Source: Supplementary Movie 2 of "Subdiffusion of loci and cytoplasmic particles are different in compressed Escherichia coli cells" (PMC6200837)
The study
The authors squeeze living E. coli under a pressurised, flexible PDMS valve in a microfluidic chip and track fluorescently tagged chromosomal loci or cytoplasmic particles shortly after the pressure is applied.

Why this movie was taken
It belongs to a control experiment on the condition of the cells after compression. The cells are the Ori2 strain (derived from MG1655), which carries a chromosomal locus near the replication origin tagged with GFP-parB. They had just been filmed in fluorescence for 100 s under 15 psi, in M9 medium with glucose and casamino acids. The pressure was then reduced to about 5 psi, so that the same cells stayed lightly trapped but regained contact with the medium, and this movie was started at the same spot. It is a single bright-field view, so the GFP label is not shown. It covers about 5 hours; the frame interval and scale are not stated, and no clock or scale bar is visible in the first and last frames.

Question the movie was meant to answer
What is the state of the previously compressed cells over the hours after the pressure is reduced?

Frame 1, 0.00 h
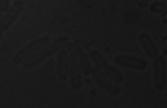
These are *E. coli* rods, each a crowded cytoplasm and folded chromosome inside a thin envelope. Turgor pushes outward, and the peptidoglycan wall bears that load and holds the rod shape. In normal growth, MreB-guided synthesis inserts new wall along the sides so the cell lengthens at nearly constant width, then FtsZ organises a septum at mid-cell. In glucose with casamino acids, unstressed cells typically double within about an hour, so five hours would allow several generations.

The experiment asks whether squeezing at 15 psi left these cells able to grow, or instead ruptured the envelope or stalled wall synthesis and division. Lowering the pressure to 5 psi returns access to nutrients while keeping the cells lightly trapped.

At this moment several cells keep continuous, rounded-ended outlines, including three separate neighbouring rods, so their walls have held their shape. A much broader, elongated body lies at the other end of the group; it could be a cell still flattened by the valve, or adjoining cells that are not resolved. Between them, a crowded patch has broken, irregular outlines, perhaps damaged cells or just overlapping ones out of focus. The contrast comes from refraction at cell edges and is very weak, so an intact outline suggests survival of the envelope but cannot yet show viability.

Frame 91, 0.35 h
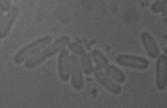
The cells have held their rod shape but have not visibly resumed growth in these first 20 minutes or so. The isolated rod measures the same from pole to pole at the start and end, to within about 3%, and no new septum or separation is evident. At a one-hour doubling time it should have lengthened by about a quarter, so envelope growth is probably slowed or paused. Recovery from stress or continued confinement could explain that, as could lasting damage.

Brighter illumination corrects my earlier reading: the broad body is two rods side by side, and the crowded patch contains several rods with mostly continuous outlines, so envelope failure is less widespread than it seemed. The clustered cells look paler inside than the isolated three; they may have lost some cytoplasmic mass or be more flattened, though focus could also do this. A cell cut off by the upper edge keeps its curved pole throughout, so its less regular outline at the end gives no sign of a collapsing envelope.

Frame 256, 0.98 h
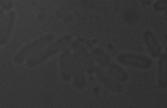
The cells are still close to a standstill through most of this first hour. Five rods can be followed from pole to pole: the isolated rod, its neighbour, the upper long rod, and the clustered rods at the two ends of the group. Between 0.35 and 0.9 h they gain on average only about 1%, when a one-hour doubling would add nearly half. The upper long rod gains about 3%, so very slow growth in some cells is possible. The faded outlines and slightly larger rod at the end are defocus, since the edges were continuous about six minutes earlier, so they show neither lysis nor growth.

This could be a lag before recovery or a lasting arrest. Compression damage, the continued 5 psi load or light stress from the preceding fluorescence filming could each cause it. In other work, E. coli held under a PDMS layer at about 5 psi kept an essentially normal growth rate (PMC4471898), so the load alone is a weaker explanation, whereas repeated blue-light exposures stopped or killed E. coli (PMC7193368). Shape alone cannot prove viability, because a dead cell's peptidoglycan can stay rod-shaped.

A partly visible cell at the far edge shifts and rotates, probably by passive displacement.

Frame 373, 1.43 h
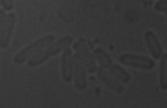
The cells have begun to elongate, slowly. From 0.9 h, before the focus slipped, to 1.43 h, all five rods I can follow lengthen by 5–6%, about 10% per hour, after gaining only about 1% in the half hour before. The isolated rod keeps the same width, so this is not simply an outline broadened by focus. At a one-hour doubling time each should have lengthened by more than a third in this interval, so growth is far below normal, but it is no longer absent.

In other work, E. coli expands its envelope in step with biomass (PMC10350831), so elongation at constant width suggests living, metabolising cells and not preserved shells. A lag of most of an hour followed by slow recovery now fits better than lasting arrest. Continuous outlines return in much of the crowded group as focus improves, which supports defocus rather than lysis as the reason they had faded.

The lower of the paired long rods shows a notch partway along, and at the clearest moment its outer half looks like a separate, rounded cell. It may be two sister cells end to end, or one cell with a septum partway. The notch comes and goes with focus, so I cannot call it a new division.

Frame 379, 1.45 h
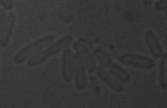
The cells have not visibly changed over this interval of about a minute, and it is too short to test growth: at the 10% per hour seen just before, a rod would lengthen by only about 0.2%, and even an hourly doubling would add only about 1%. The isolated rod and its neighbours keep their size and position, so the slow elongation inferred earlier is neither strengthened nor weakened.

What improves is the evidence for intact envelopes. In the middle of the crowded group, rods that looked fragmented a minute ago now show long, continuous sides and rounded poles, as does the outermost rod beside them. Walls could not be rebuilt that fast, so this is a focus change, and those cells had kept their shape all along. That further weakens the idea of widespread rupture.

The lower long rod still narrows partway along, with no deepening or separation, so an unfinished septum and two abutting sisters both remain possible.

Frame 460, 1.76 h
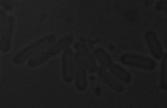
The cells go on elongating slowly, still intact in outline. In these 19 minutes all five rods I can follow gain between 2% and 5%, averaging a little over 3%, which again is about 10% per hour. A rod doubling hourly would have gained nearly a quarter, so growth remains several times slower than normal. The small gains add up: since 0.35 h these rods have lengthened by about a tenth, the isolated one by about 11% at unchanged width, which is more than focus error can explain.

Around 1.66 h, when focus is best, most rods show continuous sides and rounded poles, so the fading before and the dimming after do not indicate lysis. The lower long rod's constriction has not visibly deepened, and no sisters separate, giving no sign of active septation.

The rod at the far edge shifts along its length and tilts slightly; fluid, the trap or a neighbour out of view probably nudged it. Continued elongation makes living metabolism the better reading for the cells measured, though it says nothing yet about those that cannot be resolved.

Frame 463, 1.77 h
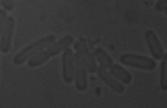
The cells show no biological change over this interval of under a minute or so, in which even a rod doubling hourly would lengthen by only about 1%. The isolated rod and its neighbour keep their lengths and positions, so the case for slow elongation stands as it was.

The cells do come back into clearer view, with continuous sides and rounded poles on the paired long rods, most clustered rods and the rod at the far edge beside them. Envelopes could not be rebuilt this quickly, so the dimming just before was optical, not lysis.

Even with sharper edges, the paired and clustered rods still look paler inside than the isolated ones. They may hold less dense cytoplasm, through leakage, or be flatter under the valve, though a difference in height could do the same. Since they elongate at about the same pace as the isolated rod, severe leakage is unlikely. The lower long rod's narrowing is again visible but no deeper, so an unfinished septum and two abutting sisters remain possible.

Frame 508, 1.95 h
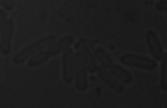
The cells keep elongating slowly, with envelopes still holding the rod shape. Over these 11 minutes the rods I can follow gain about 2% on average, close to the earlier pace of 10% per hour and near the limit of what can be measured in so short a time. A rod doubling hourly would gain about 13%, and no sister cells separate. Nearly two hours in, the same rods are about 13% longer than at 0.35 h, so they have recovered some growth but are far behind an unstressed cell.

The paired and clustered rods remain paler inside than the isolated ones through several shifts in focus, until the light drops at the end. Momentary defocus therefore explains this poorly; lost cytoplasmic mass or flattening under the valve are possible, though a steady difference in height would look the same. The faded outlines at the end follow that sudden dimming, so they do not show lysis.

The lower long rod's narrowing still varies with focus instead of deepening, which gives no evidence of active septation.

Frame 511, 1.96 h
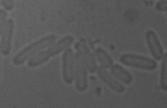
The cells show no biological change over this interval of under a minute, too short to test growth, since a rod doubling hourly would lengthen by only about 1%. The isolated rod and its neighbour keep their lengths and positions, so the case for slow elongation is neither strengthened nor weakened. With the light restored, the paired long rods and most clustered rods again show long sides and rounded poles, confirming that the preceding fading was not lysis.

I should soften my earlier reading of pale interiors: the clustered and paired cells differ from the isolated ones at least as much in having fainter edges, which flattening or a different height could produce without lost cytoplasm. Leakage remains only a guess.

The lower long rod now reads as a nearly continuous body with no clear cleft, so nothing here suggests an advancing septum.

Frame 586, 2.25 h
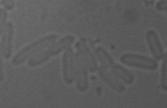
Most cells continue to elongate, but one apparently does not. In these 17 minutes the isolated rod gains about 4%, and the other four rods I have been following gain between 1% and 5%, which keeps to roughly 10% per hour. A rod doubling hourly would lengthen by a little over a fifth, so growth is still slow, and no sister cells separate.

The rod at the far edge stays the same length to within about 1% while it slides along its own axis past the paired rods by roughly a tenth of its length, and part of another outline appears beyond it. It therefore looks arrested or slower than its neighbours, and its unchanged length shows that focus alone does not stretch every outline. Fluid, the flexible trap or a push from growing cells out of view could have moved it; the growth of nearby cells makes a push plausible, but nothing here shows it.

Most rods fade near 2.05 h, regain continuous sides and rounded poles by 2.15–2.20 h, then fade again. Such reversible loss of outline fits defocus, not lysis.

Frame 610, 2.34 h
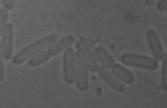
The cells show no clear change over these five to six minutes, which are too short to test their growth: at about 10% per hour a rod would lengthen by only about 1%, less than focus changes can mimic. Over the longer run the trend is plain. Since 0.35 h the five rods I have followed have lengthened by 15–20%, the isolated one by about 18%, all at nearly constant width.

The envelopes still hold. Outlines blur across the whole field at 2.32 h and return about a minute later with the same sides and poles, so this was optical, not lysis. At the end of the cluster nearest the isolated rod, two cells lie nearly end to end with a clear junction between them. They may be sisters from an earlier division, but the junction was already present at the start, so it is not a new septum.

The rod at the far edge shifts only slightly without elongating, again probably passively. The sustained elongation of the others points to living cells, growing several times more slowly than usual.

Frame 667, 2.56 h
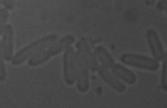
The cells go on elongating slowly, and their walls keep the rod shape. In these 13 minutes the isolated rod gains nearly 3% and its neighbour about 2%, the upper long rod and the clustered rod nearest it 3–4%. That is about 13% per hour, slightly faster than before, though a rod doubling hourly would have lengthened by about 16% in this interval alone.

In the clustered pair nearest the isolated rod, the upper cell's free pole creeps outward in small, mostly same-direction steps. Its inner end stays nearly in place while the cell lengthens by about 3%, so slow elongation explains this better than sliding. The rod at the far edge slides a little farther and again shows no gain in length.

The lower long rod's outer half looks separate from about 2.45 h, after appearing nearly continuous at 2.37 h. Since this cleft has come and gone before, it is not evidence of active septation. The final fading follows a dimmer field and does not indicate lysis.

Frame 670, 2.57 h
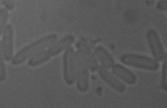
The cells show no biological change over this interval of under a minute, when even a rod doubling hourly would lengthen by only about 1%. The isolated rod and its neighbours keep their lengths and positions, so the slow elongation seen before is neither strengthened nor weakened. As the light returns, the paired long rods, the rod at the far edge and several clustered cells regain clear sides and rounded poles, confirming that the fading just before was optical and not lysis.

The clustered cell whose free pole had been creeping outward holds still here. Its inner end, at the junction with the cell behind it, is now better resolved, which supports reading the earlier creep as elongation away from a fixed end.

The lower long rod again reads as nearly continuous, with its cleft hard to see. The cleft's repeated return and loss still fits focus better than an advancing septum.

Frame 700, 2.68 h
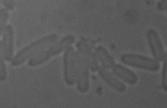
The cells continue their slow elongation, with their walls keeping the rod shape. In these six to seven minutes the rods I can follow gain 1–3%, averaging about 2%; each change is close to the measuring error, but all five go the same way. The isolated rod's apparent length wavers by a percent or so with focus on the way. A rod doubling hourly would have lengthened by about 8%, so growth remains well below normal.

The clustered cell I have been watching ends with its free pole slightly farther out, although the pole moves back and forth on the way. The cell beside it shifts outward a little too. Its inner junction has blurred again, so this interval alone cannot separate elongation from sliding, but the gain of about 2% agrees with its earlier trend.

The lower long rod's notch is visible again near 2.63 h and at the end, fainter in between, with no sisters separating. It still gives no evidence of active septation.

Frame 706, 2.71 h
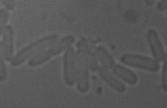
The cells show no biological change over this interval of about two minutes, in which even a rod doubling hourly would lengthen by only about 2%. The isolated rod and the one touching it keep their positions, and no length change can be told from focus over so short a time. Taken from 0.35 h, however, the five rods I have followed are now 22–27% longer.

The clustered cell I have been watching keeps its free pole in place, while its inner end and the junction with the cell behind it come back into clearer view. It is still a single rod, about a quarter longer than at 0.35 h, with no septum visible.

The lower long rod's notch fades again without any sister separating, which still fits focus better than a septum advancing or reversing. The cells dim together partway through and recover with the same sides and poles, so the envelopes still hold shape in cells that are slowly growing.

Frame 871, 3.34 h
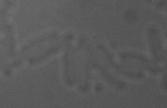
The cells elongate up to the point where focus is lost, and those beside the isolated rod then rearrange. Between 2.71 and 2.9 h the five rods I can follow gain 2–4%, or about 14% per hour, the isolated one about 2%. A rod doubling hourly would lengthen by about 55% over the whole 38 minutes, so growth is still slow.

The clustered cell I have been watching swings its free pole toward the isolated rod between about 2.85 and 3.05 h, closing most of the gap, then creeps on outward. Specks lying among the cells shift far less than the pole does, so a moving trap is a poor explanation. Pivoting as crowded, elongating cells press on one another is more likely, although the inner end is too blurred to measure how much of the later creep is elongation.

From about 3.03 h all the cells blur together and stay blurred. Their surviving sides and poles fit sustained defocus better than simultaneous lysis, so late broadening and the apparent merging of neighbours should not be read as swelling or fusion.

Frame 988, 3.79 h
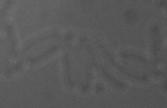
The clustered cell beside the isolated rod keeps extending outward through the blur, so the group is still slowly enlarging. Its free pole advances steadily by about a fifth of the cell's last clearly measured length in these 27 minutes, while specks lying among the cells stay put. Since the advance is gradual and local, elongation probably contributes, but the inner end is too blurred to separate it from sliding. The free pole of the clustered rod nearest the paired long rods also edges outward. A rod doubling hourly would lengthen by more than a third, so growth remains below normal.

The watched cell lies so close to the isolated rod that, from about 3.56 h, their facing edges read as one continuous curve. This is probably contact or optical overlap after the earlier swing, because each wall encloses its own cell and E. coli does not normally fuse. The isolated rod's far end seems to bend away from its original line, perhaps because neighbours hold it there.

The far-edge rod's outline becomes more diffuse, but weak focus accounts for that as well as envelope loss would. No sister cells can be seen separating.

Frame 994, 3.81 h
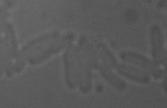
The cells' envelopes still hold their shape. Within under a minute the isolated rod, the rod touching it, the paired long rods and several clustered cells go from blurred to sharper sides and rounded poles. Walls could not be rebuilt that quickly, so the long fading since about 3 h was mostly defocus, not mass lysis. The interval is too short to test growth by itself, since a rod doubling hourly would lengthen by only about 1%.

The clustered cell that swung toward the isolated rod now shows its own free pole, and a faint seam separates it from that rod. This supports close contact between two walled cells and makes the continuous edge I described earlier an optical overlap. With both ends traceable again, this cell is roughly a quarter to a third longer than when it was last sharp, near 2.85 h, so its outward advance included real elongation and not only sliding.

The lower long rod shows no clear cleft, so there is still no sign of septation there.

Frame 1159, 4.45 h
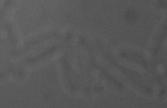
The cells nearest the isolated rod are still elongating and pushing outward. The clustered cell I have been watching moves its free pole steadily away from the cluster, by roughly a third of its own length, and comes into line with the cell behind it. Around 4.0 h, while its outline is still traceable, it is about a third longer than at 2.85 h and no wider, so part of this advance continues a real lengthening; straightening of the pair supplies the rest. From about 4.2 h, the rod touching the isolated one tilts outward.

Specks lying among the cells barely move meanwhile, so a shifting trap does not explain the local motion; growth against crowded neighbours probably does. An hourly doubling would add about 55% in these 38 minutes, more than any of these cells shows. The paired long rods and isolated rod are too blurred, and too hidden by neighbours at their ends, for their lengths to be compared.

The clustered rod nearest the paired long rods begins to lean away from its neighbour late in the interval. All outlines soften together from about 4.0 h, as in earlier defocus, so this is not evidence of lysis.

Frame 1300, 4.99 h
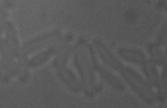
The cells have clearly grown, and some have probably divided, by the end of five hours. When focus returns at 4.99 h, the cell I have been watching is about a third longer than near 4.0 h and roughly twice its length at the start. Where the isolated rod lay, there is now a shorter cell, about two-thirds as long as that rod was near 2.9 h, with a closed outer pole and another cell meeting it at an angle. Division is the likeliest reading, although the moment it happened is hidden by blur.

The clustered rod nearest the paired long rods bows outward from about 4.5 h while its ends stay close to the group, opening a lens-shaped gap beside it. In the sharp view it reads as two segments meeting at a kink. An elongating rod held at both ends would buckle like this, and a septum could give way at the bend, so growth explains it better than a shifting trap.

The clustered rods show continuous sides and rounded poles, so the preceding blur was not mass lysis. The lower long rod's outer part looks like a compact, separate cell, but that cleft has come and gone before. At one doubling per hour each cell could have given roughly thirty descendants, so growth has been slow throughout.

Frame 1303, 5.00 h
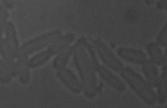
The cells end the five hours with intact envelopes and clear signs of growth. Within under a minute, the paired long rods, most clustered rods and the rods at both edges regain sharp sides and rounded poles. Walls could not be rebuilt that fast, so the recent fading was defocus. The interval itself is too short to test growth, since even a rod doubling hourly would lengthen by only about 1%.

The clearer edges confirm that the clustered rods have fanned apart, with a real wedge between them, and that the two segments of the bowed rod meet at a kink. The cell in the isolated rod's place keeps a closed outer pole, which supports a completed division there. The outer part of the lower long rod keeps its compact outline in sharp focus, which favours a separate cell, but not whether it divided during the movie or was a neighbour from the start.

Several short rods now resolve at the edges of view; they may be new daughters or have been pushed in. For the cells followed, the result is slow growth and probable division, so these cells were alive after compression, although the rod at the far edge, which showed no elongation while it could be measured, means that need not hold for every cell.

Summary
An *E. coli* rod grows when turgor stretches the envelope and MreB-guided synthesis adds side wall; FtsZ then organises division. These previously compressed cells pass through a lag, then elongate slowly, and by the end have probably begun to divide.

From 0 to about 0.9 h the rods that can be measured hardly change, gaining about 1%. From then on five of them, in and outside the cluster, lengthen together at nearly constant width, first by about 10% per hour and by 2.9 h by about 14%. By 2.34 h they are 15–20% longer than at 0.35 h, and by 2.71 h 22–27%. One rod at the far edge slides along its axis but keeps its length to within about 2% from 1.8 to 2.9 h.

From about 3 h the outlines blur, but the cluster keeps expanding. The clustered cell beside the isolated rod is about a third longer at 4.0 h than at 2.85 h, and roughly twice its starting length by 5.00 h. The pair it belongs to spans about 70% more at 5.00 h than at 2.34 h. The isolated rod is replaced by a shorter cell with a closed pole and another cell beyond it, and a clustered rod bows outward into two segments meeting at a kink. Outlines returned repeatedly with focus, so I saw no mass lysis.

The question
The movie largely answers it. Most cells that can be followed kept their envelopes, resumed growth after nearly an hour and probably divided in some cases by 5 h, so they were viable after 15 psi. Companion recordings after 20 psi (same strain) and 10 psi (another strain) also show longer or more numerous cells within five hours, with some individuals barely changing.

Blur after 3 h hides the moments of division, crowded cells cannot all be identified, and some edge cells may have moved in, so a survival fraction cannot be given. Growth was several times slower than the hourly doubling I used as a yardstick, but temperature is not stated and there is no uncompressed or unilluminated control. E. coli held under PDMS at about 5 psi grew essentially normally elsewhere (PMC4471898), and blue light can stop E. coli growth (PMC7193368), so filming light is a plausible contributor, but the movie cannot separate the causes.

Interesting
1. Growth accelerates within the same cell: the clustered cell beside the isolated rod gains almost nothing before 0.9 h, about 15% per hour up to 2.85 h, and about 25% per hour afterwards, a doubling time near 3 h. This looks like recovery from stress. Confidence is moderate, because later outlines are less sharp. Autofocused length tracking, with pressure and illumination varied separately, would test it.

2. The clustered cells fan outward and one bows until it kinks, while specks among them hardly move. Growth against crowded neighbours could push free poles out and buckle a rod held at both ends. Confidence is moderate to high for growth over a moving valve. Fixed beads and a membrane label would show where septa form relative to the bend.

3. Recovery is uneven: the far-edge rod shows no elongation over more than an hour in which its neighbours gain about 14%. It may be dormant, damaged or simply slower. Confidence is moderate, since it lies at the margin and is not measurable for the whole movie. By contrast, the faint clustered cells grow as fast as the isolated rod, so low contrast here probably means flattening or height, not lethal leakage. Propidium iodide with a cytoplasmic reporter could distinguish these states.

